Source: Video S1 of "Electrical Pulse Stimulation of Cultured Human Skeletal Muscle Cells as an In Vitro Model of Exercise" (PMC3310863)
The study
The authors grow satellite cells from biopsies of a human abdominal muscle (healthy adult donors), differentiate them for about 8 days into multinucleated myotubes on gel-coated plates, apply electrical pulses through carbon electrodes, and test what this does to the cells' metabolism, mitochondria and gene expression.

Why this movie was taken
It is a direct view of the living cells under the chronic, low-frequency regime: single bipolar pulses of 2 ms, 30 V, at 1 Hz, given continuously for the last 24 or 48 h of differentiation. It is a single panel that appears to be plain transmitted light, with no fluorescent marker and a round field with dark edges. No untreated control is shown. The donor, the moment within the stimulation period, the frame interval and the scale are not stated; no clock, scale bar or pulse marker is visible in the frames supplied. About half of the file's frames are duplicates.

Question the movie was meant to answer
Do the cultured muscle cells respond visibly to the pulses, and if so, how does any response relate in time to the pulses?

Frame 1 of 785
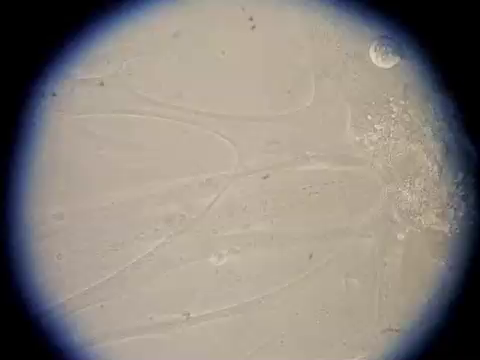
These are human skeletal muscle fibres in culture: satellite cells from an abdominal muscle biopsy have fused into myotubes, each a single long cytoplasm with many nuclei. The unstained frame shows them as long, low-contrast bands with faint refractile borders; they run roughly parallel, branch or meet, and leave smoothly curved gaps between them. Several converge on a granular, refractile mass, probably a clump of rounded, dying or retracted cells and debris, which may also act as a mechanical anchor. The round body nearby could be a detached cell or a bubble.

In mature muscle, depolarisation spreads along the membrane and into the T-tubules, where voltage sensors (Cav1.1) open ryanodine receptors. Calcium leaves the sarcoplasmic reticulum, binds troponin and lets myosin pull on actin; SERCA then pumps the calcium back and the fibre relaxes. Here the electrodes replace the motor nerve, and a 2 ms pulse each second leaves time for relaxation between twitches. The test is whether these myotubes have enough of this machinery, and enough freedom on their soft gel, to shorten visibly at the pulse rhythm.

The myotubes are extended and mostly still attached, but neither striations nor nuclei are clearly resolved, and one frame cannot tell whether they are resting or mid-twitch.

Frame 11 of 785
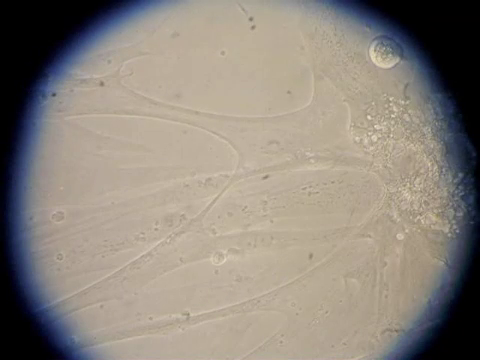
The myotubes make one quick twitch in this interval. Between about frames 3 and 9, the strand running from the central branch point to the granular mass and the long lower arc move toward each other, into the loop they enclose. The lower border of the upper oval bows outward with the branch point, and by frame 11 all are falling back toward rest. The video detail is still clearing, but that would not drive two borders in opposite directions while the mass and the round body stay put. Cross-bridges pulling briefly on bundles with anchored ends would. One event cannot show whether a pulse drove it.

The clearer view shows how the sheet is held. Myotube borders form smooth inward arcs between branch points, and several bands run into the mass. In other adherent cells such arcs reflect steady cytoskeletal tension between anchorage points, so these myotubes are probably under resting tension, to which the twitch adds. Rows of granules, perhaps lipid droplets or vesicles, lie along the thin cells. The round body has a granular interior, so a detached cell now seems likelier than a bubble.

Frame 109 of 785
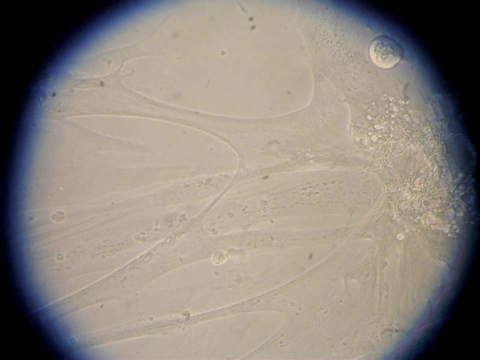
The myotubes twitch rhythmically. After relaxing from the first twitch by about frame 15, they contract again near frames 30, 55, 80 and 105, evenly spaced about 25 frames apart. Each time the strand to the granular mass and the long lower arc move into the loop, and the lower border of the upper oval bows outward, all starting within the same two frames or so. They hold the contracted position for a few frames and return more slowly; at frame 109 they are only starting to relax. The round cell and the mass do not move, so this is neither stage movement nor focus.

A fast start and slower return fit a calcium transient: release engages cross-bridges at once, while relaxation waits for SERCA to clear calcium and for stretched bundles to recoil. In mouse myotubes, calcium rises in step with 1 Hz pulses (PMC3534077). If each twitch answers one 1 Hz pulse, 25 frames are one second. The even rhythm and common start suggest that the electrodes pace the cells, although no pulse is visible. Each twitch returns to the same rest, so there is no sustained shortening or detachment.

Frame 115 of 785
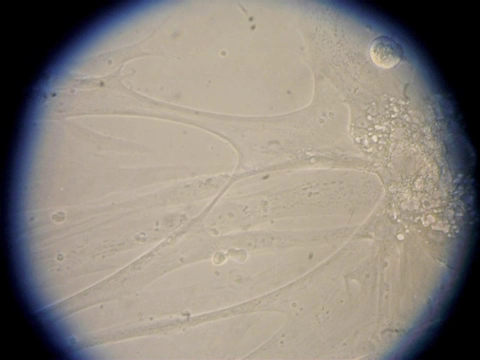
The myotubes are relaxing from the twitch that began near frame 105. The strand, the oval's lower border and the lower arc slide back most of the way to their resting positions by frame 115, as expected while calcium is cleared and cross-bridges let go.

A second, different change begins at the end of this relaxation. The granular mass changes texture, the myotube border meeting it sharpens, some granule rows fade, and vesicles and a paired refractile body beside the lower myotubes come into relief. Branch points and arcs do not make the sideways movement of a twitch here, and a small body within a gap changes appearance with everything else. The change also comes about ten frames after the last twitch, out of step with the 25-frame rhythm. This is therefore probably a focus shift, not a contraction.

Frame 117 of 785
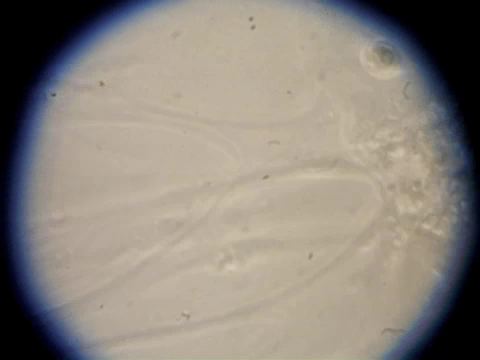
The myotube sheet, the granular mass and the round body all leave the focal plane together in about one frame. Myotube borders soften into broad bands, granule rows vanish, and the specimen shifts slightly in a common direction, while dark specks stay sharp and fixed, so those specks are probably dirt in the optics and not cell granules.

This is not one of the twitches. In a twitch the strand and the lower arc move in opposite directions while the round cell and the mass stay still; here everything shifts and blurs together, the probably non-contractile round cell included. It also falls about twelve frames after the last twitch began, midway through a 25-frame cycle. Refocusing, a knocked stage or a cut in the recording explains it best. The arcs and the gaps between myotubes keep their shape, so the cells themselves are probably in their resting phase.

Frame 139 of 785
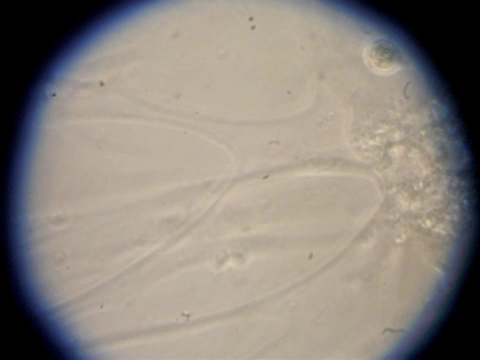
The myotubes keep twitching although they are out of focus. Near frame 131 the blurred lower border of the upper oval and the strand to the granular mass step in the same direction as in the earlier twitches, about 25 frames after the one at 105. They then begin to move back, just as the focus also starts to return. The rhythm therefore runs through the blur, which makes it more likely that an outside pacemaker, the electrical pulses, sets it.

The flat, defocused hold from frame 117 is something separate. It lasts far longer than a twitch and includes the round cell, so it fits a focus or stage movement. In the last few frames the myotube borders, the paired body, the mass and the round cell regain part of their definition together, but are still blurred at frame 139. Branch points, arcs and attachments to the mass are kept, so the cells are intact, with no tearing or lasting shortening.

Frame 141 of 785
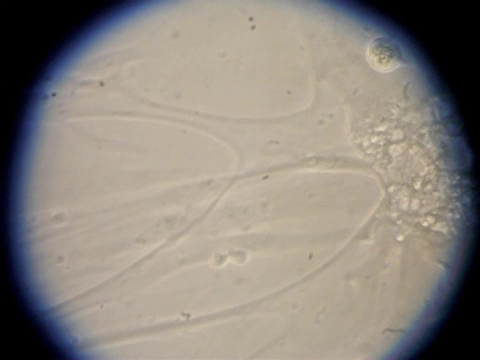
The myotubes come further into focus over these two frames. Their borders tighten from broad bands into thin refractile edges, the loop meeting the granular mass ends in a crisp corner, and the paired body resolves into two lobes. The sheet is also about ten frames past its last twitch, so some of the small border movement is probably its relaxation, but the focus change is too large to separate the two.

The round cell, which stayed still during the earlier twitches, sharpens in step with the myotubes. That makes a turn of the focus knob, not a settling sheet, the main cause. No new pull along any myotube is visible.

The mass now separates into many rounded, refractile bodies, which strengthens the reading of rounded or dying cells and blebs held where myotubes anchor.

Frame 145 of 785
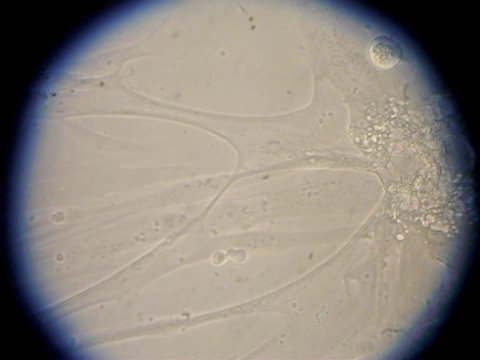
The myotubes are in the quiet phase between twitches, and the whole specimen continues moving into focus. Borders keep thinning over these four frames, and granule rows in the thin cells begin to reappear. The round cell, the gap edges and the mass sharpen together, while the optical specks barely change, so the distance between specimen and objective is changing. A lifted sheet settling back would not take the round cell with it, so a hand on the focus is more likely. No new sideways pull of the strand or the arcs is visible.

The clearer plane shows thin, flattened myotubes with smooth arcs held at the same branch points, an intact sheet probably still under resting tension. The mass resolves into vesicles of many sizes around a smoother centre, which fits blebbing or vacuolated, probably dying cells, though lipid-filled cells remain possible.

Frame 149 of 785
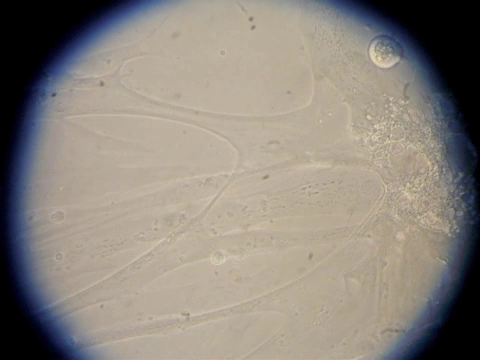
The myotubes remain in the resting phase between twitches. Their branch points and the corner at the granular mass make no new pull while the focal plane passes to another depth of the culture. Structures change in opposite directions: fine granule rows sharpen, while the paired body fades, the lower arc softens into a double edge and the mass loses its bright vesicles. This is the reverse of frame 115, so the focus is sweeping back through the depths it left. A twitch moves the borders sideways and would not sort structures by depth like this.

The sweep also reveals layering. Aligned granules, perhaps lipid droplets or mitochondria lying along the cytoskeleton, fill the area inside the loop. That area is therefore probably covered by a thin, flat myotube or other elongated cell, with the arcs belonging to thicker cells around or above it. During the earlier twitches the loop's borders moved while most of these granules stayed still, which also suggests two layers that are only loosely coupled.

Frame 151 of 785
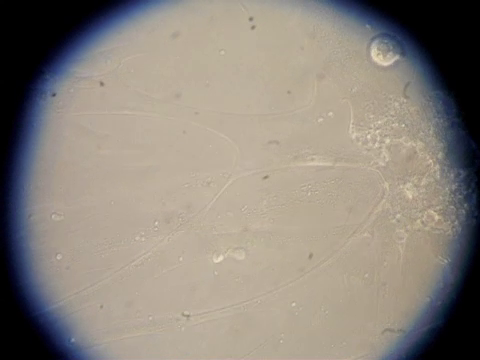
The myotubes are at rest late in the cycle, about twenty frames after the twitch near 131, and show no contraction between these two frames. The granule rows inside the loop switch from dark to bright, while the upper arcs fade and the paired body becomes two bright lobes. Dense, refractile particles reverse contrast this way when the focal plane crosses them. The granules therefore probably have a higher refractive index than the cytoplasm, as lipid droplets would, though mitochondria are not excluded. A calcium-triggered twitch would not be expected to invert their contrast without moving the plane.

The paired body does not return to its earlier appearance, so the focus has probably continued past the original plane. The mass loses its crisp vesicles while one edge beside it sharpens, which fits a thick heap of rounded cells above or beside thin myotubes.

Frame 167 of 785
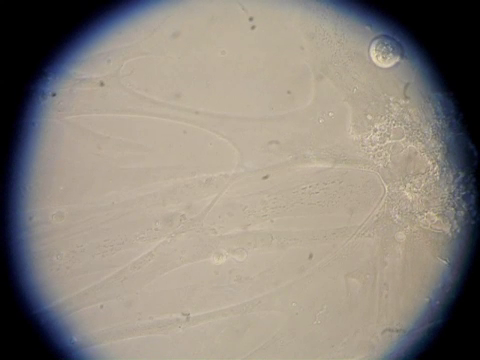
The myotubes twitch again near frame 155, on the same 25-frame rhythm. At this off-plane focus, the lower border of the upper oval bows outward and the strand to the granular mass moves into the loop, while the round cell stays put. The contraction starts before the focus next changes, so refocusing cannot have caused it.

The focus then changes abruptly near frame 160 and sharpens a little more by the end. The granules inside the loop turn from bright back to dark, which supports them being refractile particles crossed by a moving focal plane. The round cell, probably not contractile, changes in step with this part.

This plane gives a fuller view of the culture. Broad, flat myotubes run side by side, and several cross the area inside the loop, strengthening the case that it is cell-covered. The upper oval, with a smooth closed border and little inside, looks like a true gap between cells, its rounded edge probably shaped by resting tension. The paired body resolves into two round, granular bodies, probably rounded cells.

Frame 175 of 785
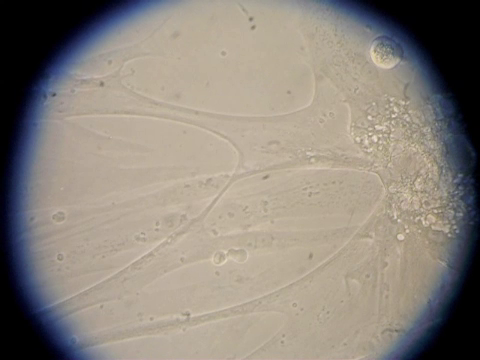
The myotubes are relaxed between twitches, and keep their length and anchorage while the focal plane moves into the thicker parts of the culture. The loop's corner at the granular mass and the branch points hold, apart from small edge offsets that defocus could produce. The change runs gradually through the interval, with none of the sudden sideways step that starts a twitch. The round cell changes in step, so refocusing explains this best.

The new plane clarifies the architecture. The arcs around the upper oval and the diagonal strand from the central branch point sharpen into continuous, cable-like myotubes, while granule rows in the flat cells inside the loop weaken. The arcs are therefore probably raised bundles under resting tension, bridging thinner cells. This would suit the twitches, which move these bundles far more than the thin layer.

The mass resolves again into many bright vesicles, probably blebs or remnants of dying cells, and small round bodies emerge on or near the myotubes. The paired body now looks smooth and lobed, so a blebbing cell or vesicles fit as well as the two granular cells I proposed.

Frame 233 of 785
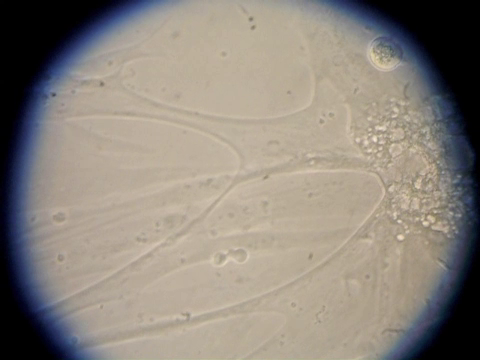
The myotubes twitch three times in this interval, near frames 180, 205 and 230, and the first two are in good focus throughout. Each time the strand to the granular mass and the long lower arc move into the loop, the central branch point is drawn with the strand, and the lower border of the upper oval bows outward. All then return to the same rest. The movement is small, up to about a twelfth of the round cell's diameter, but it is local: the round cell and the vesicles of the mass stay in place.

The strand and the lower arc both flatten as they move. That is what shortening does to curved bundles fixed at their ends, so they are probably contracting actively, while the web beside the oval may be contracting or only dragged along.

Focus is steady until about frame 229. Soon afterwards the granule rows fade, the arc edges broaden and the round cell's rim widens, which fits refocusing that happens to overlap the third twitch. The unchanged packing of the mass under repeated pulls shows that it is a firm anchor.

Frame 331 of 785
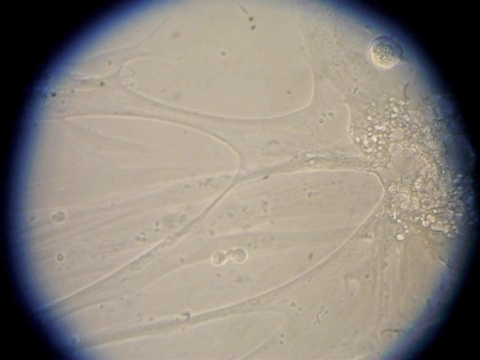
The myotubes keep to the same rhythm, contracting near frames 255, 280, 305 and 330, and frame 331 catches them close to peak contraction. The strand is drawn into the loop, the lower border of the upper oval bows outward and the long lower arc flattens. The relaxations in between are complete. The round cell and the mass stay put, so the cells move and the specimen does not.

The focus blurs further until about frame 241, returns from about 260 and is steady by about frame 281. The size of the twitches does not follow that change, which separates contraction from refocusing. With pulses about 25 frames apart, a steady, equal response would mean that each pulse excites the same bundles to the same degree.

The settled plane shows fine lengthwise lines in the thin layer, including the area enclosed by the left-hand arc, so flattened cells probably cover that area too. The lines could be cell borders, folds or cytoskeletal bundles under tension; they run along the cells, so they are not the crosswise striations of aligned sarcomeres. The upper oval stays almost featureless, supporting a true gap.

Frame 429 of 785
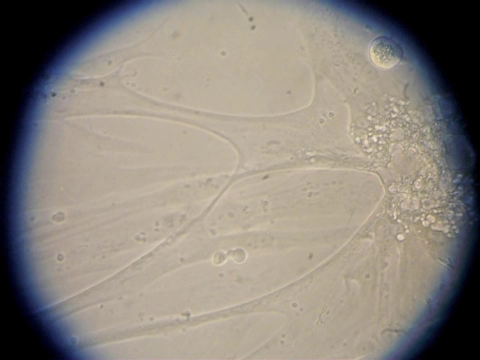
The myotubes relax from the contraction seen at frame 331, then twitch again near frames 355, 380 and 405, and frame 429 shows them back at rest. Comparing the two ends of this interval therefore compares peak with rest. From peak to rest, the central branch point slides back out of the loop, away from the granular mass, and the lower border of the upper oval moves inward and flattens. The added tension belongs to the frame 331 position.

The time course is that of a muscle twitch. The bundles reach full displacement within about two frames, stay near it for about four, fall to half within about six to eight, and then rest until the next cycle. If one cycle is one 1 Hz pulse, contraction takes under about 0.1 s and half-relaxation about 0.2 to 0.3 s. A sudden pull with a slower return fits fast calcium release and cross-bridge attachment, followed by clearance through SERCA and elastic recoil. Calcium itself is not imaged. The mass, the round cell and the paired body do not share the movement.

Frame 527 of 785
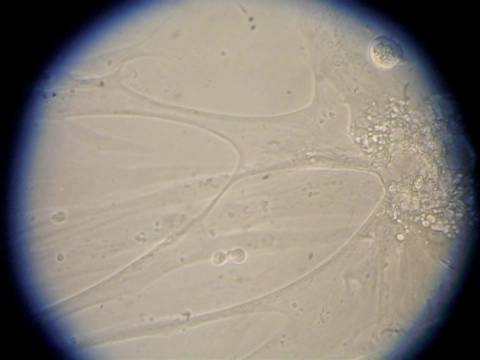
The myotubes contract four more times, near frames 430, 455, 480 and 505, and happen to be at rest at both ends of the interval, which can make them look still. There is no creep: each twitch springs back to the same resting position.

The strand between the central branch point and the granular mass shows true shortening. At each contraction, its granules nearest the mass are pulled away from the mass, while granules nearer the branch point hardly shift along the strand, so that stretch becomes about 3% shorter. Active sarcomeres in the bundle would do this; bending or passive vibration alone would not bring marks on the strand closer together in every cycle.

The vesicles in the mass move far less than the strand's granules, so the short stretch joining the two is probably pulled taut, as tissue at an anchor would be. The corner of the loop shifts only slightly. The anchor therefore holds under repeated pulling and does not visibly break down.

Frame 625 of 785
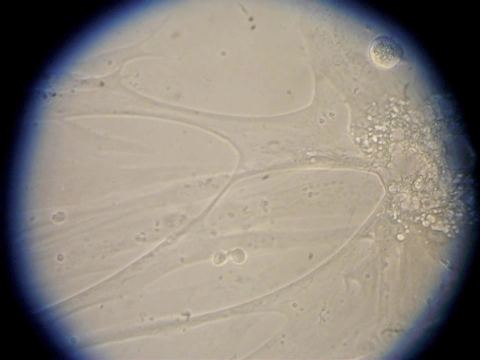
The myotubes twitch near frames 530, 555, 580 and 605, and are at rest again at both ends of the interval. The spacing stays at 25 frames and each twitch returns to the same resting length, without ratcheting or sustained contracture. One second between pulses is therefore long enough, if that is the cycle, for the cells to relax fully.

The bundles start together but relax at different rates. The oval's lower border and the central branch point are about half-way back within about six frames and nearly at rest by ten. The long lower arc and the diagonal bundle leading away from the branch point take about eight frames to come half-way, and about fifteen to settle. The common start fits a field that depolarises all the cells at once. The unequal return probably reflects differences in calcium clearance, in myosin type or in the stiffness and drag of what each bundle is attached to; the movie cannot separate these. Focus is steady, and the round cell and the mass stay still.

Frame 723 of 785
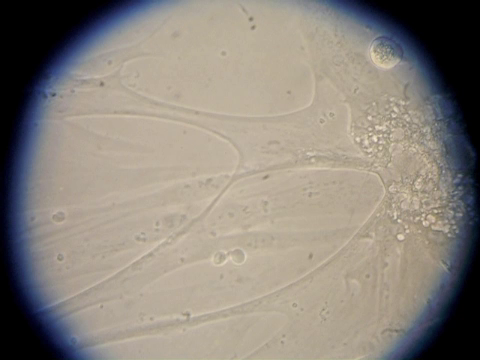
The myotubes contract four more times, near frames 630, 655, 680 and 705, and are resting at both ends of the interval. The lower border of the upper oval, the branch point, the strand and the lower arc move in every cycle while the mass and the round cell stay put, so these are real twitches and not flicker.

The twitches are no smaller or slower to start than those earlier in this steady focus, which shows no fatigue over these cycles. Calcium release, cross-bridge cycling and relaxation are therefore probably being fully restored between contractions. In cultured mouse myotubes paced at 1 Hz, contraction was maintained for at least three hours (PMC3534077), so this steadiness over seconds is expected.

The resting length and the attachments are unchanged, so the cells do repeated mechanical work without visible tearing or loss of anchorage. That each cycle repeats so exactly points to outside pacing; independent spontaneous beating in several bundles would be expected to drift apart.

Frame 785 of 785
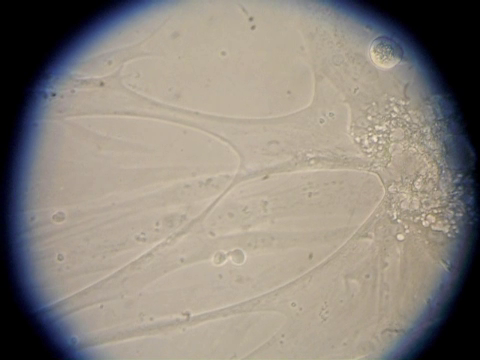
The raised myotube bundles twitch near frames 730, 755 and 780, and the movie ends with them still contracted. At frame 785 the lower border of the upper oval bows outward, the central branch point is drawn into the loop, and the strand to the granular mass reaches the fixed optical speck it clears at rest. The displacement near frame 733 is the first of these twitches, and it is gone by 744 because the bundles have relaxed. The mass, round cell and paired body do not share the movement, and focus is steady.

Calcium-driven cross-bridges shortening the bundles, followed by SERCA-driven relaxation, explain this well; passive shaking would move the loosely held bodies too. The 25-frame spacing is unchanged from the start of the movie, so the response is periodic and almost certainly paced. No pulse marker shows the delay from pulse to twitch.

Most granules of the thin cells hardly move. Those close beside the diagonal bundle are pulled along with it, so the thin cells may be less mature or more firmly attached, and are probably partly dragged.

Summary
Human myotubes, fused from satellite cells, form a network of raised, cable-like bundles over thinner, flatter cells, tied on one side to a mass of rounded, probably dying cells. Throughout the movie the bundles twitch together every 25 frames, about 32 times. In each twitch, the strand from the branch point to the mass and the long lower arc flatten into the loop between them, and the upper oval's lower border bows outward. Full displacement, up to about a twelfth of the round cell's diameter, comes within about two frames; half-relaxation takes about six to eight, and the bundles then rest. In steady focus the size does not decline. No sustained shortening, tearing or detachment appears. In muscle generally, depolarisation acts through Cav1.1 and ryanodine receptors to release calcium; myosin then pulls on actin until SERCA clears it.

The whole-field changes from about 115 to 281 are refocusing: the round cell shares them but does not share the twitches, which continue underneath (near 131 and 155).

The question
Yes, the cells respond visibly. The movement is local, while the mass and round cell stay nearly still, and granules in the strand draw about 3% closer together at each contraction. Its constant spacing and common start fit one twitch per 1 Hz pulse if 25 frames are one second. In other work, human and mouse myotubes followed 1 Hz pulses (PMC11371365, PMC3534077), while human myotubes grown without neurons typically do not contract spontaneously (PMC7909653). Pacing is therefore very likely, but without a pulse marker or an unstimulated period the movie cannot prove it or give the delay.

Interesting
First, bundles start together but relax at different rates: the oval border and branch point settle in about ten frames, the lower arc and diagonal in about fifteen. Calcium clearance, myosin type or elastic load could differ. I am confident of the difference, not of its cause; image calcium with movement, then stain the same cells for myosin and SERCA types.

Second, the strand pulls on the vesicle-rich mass, whose packing barely changes, so it acts as an anchor. Its cells may have died from overload, pulse damage or poor culture. Cut attached bundles to test tension, and compare death markers with and without pulses. One lobe of the paired body also shifts slowly and its neck thins, independently of the twitches, as a blebbing cell might.

Third, most granules of the thin cells hardly move during twitches, and they reverse contrast on refocusing (149–167), so they are refractile, perhaps lipid droplets that could fuel contraction. Thin cells may be immature or firmly attached. Confidence is low to moderate; stain for α-actinin, neutral lipid and mitochondria, and follow droplet volume with and without stimulation.

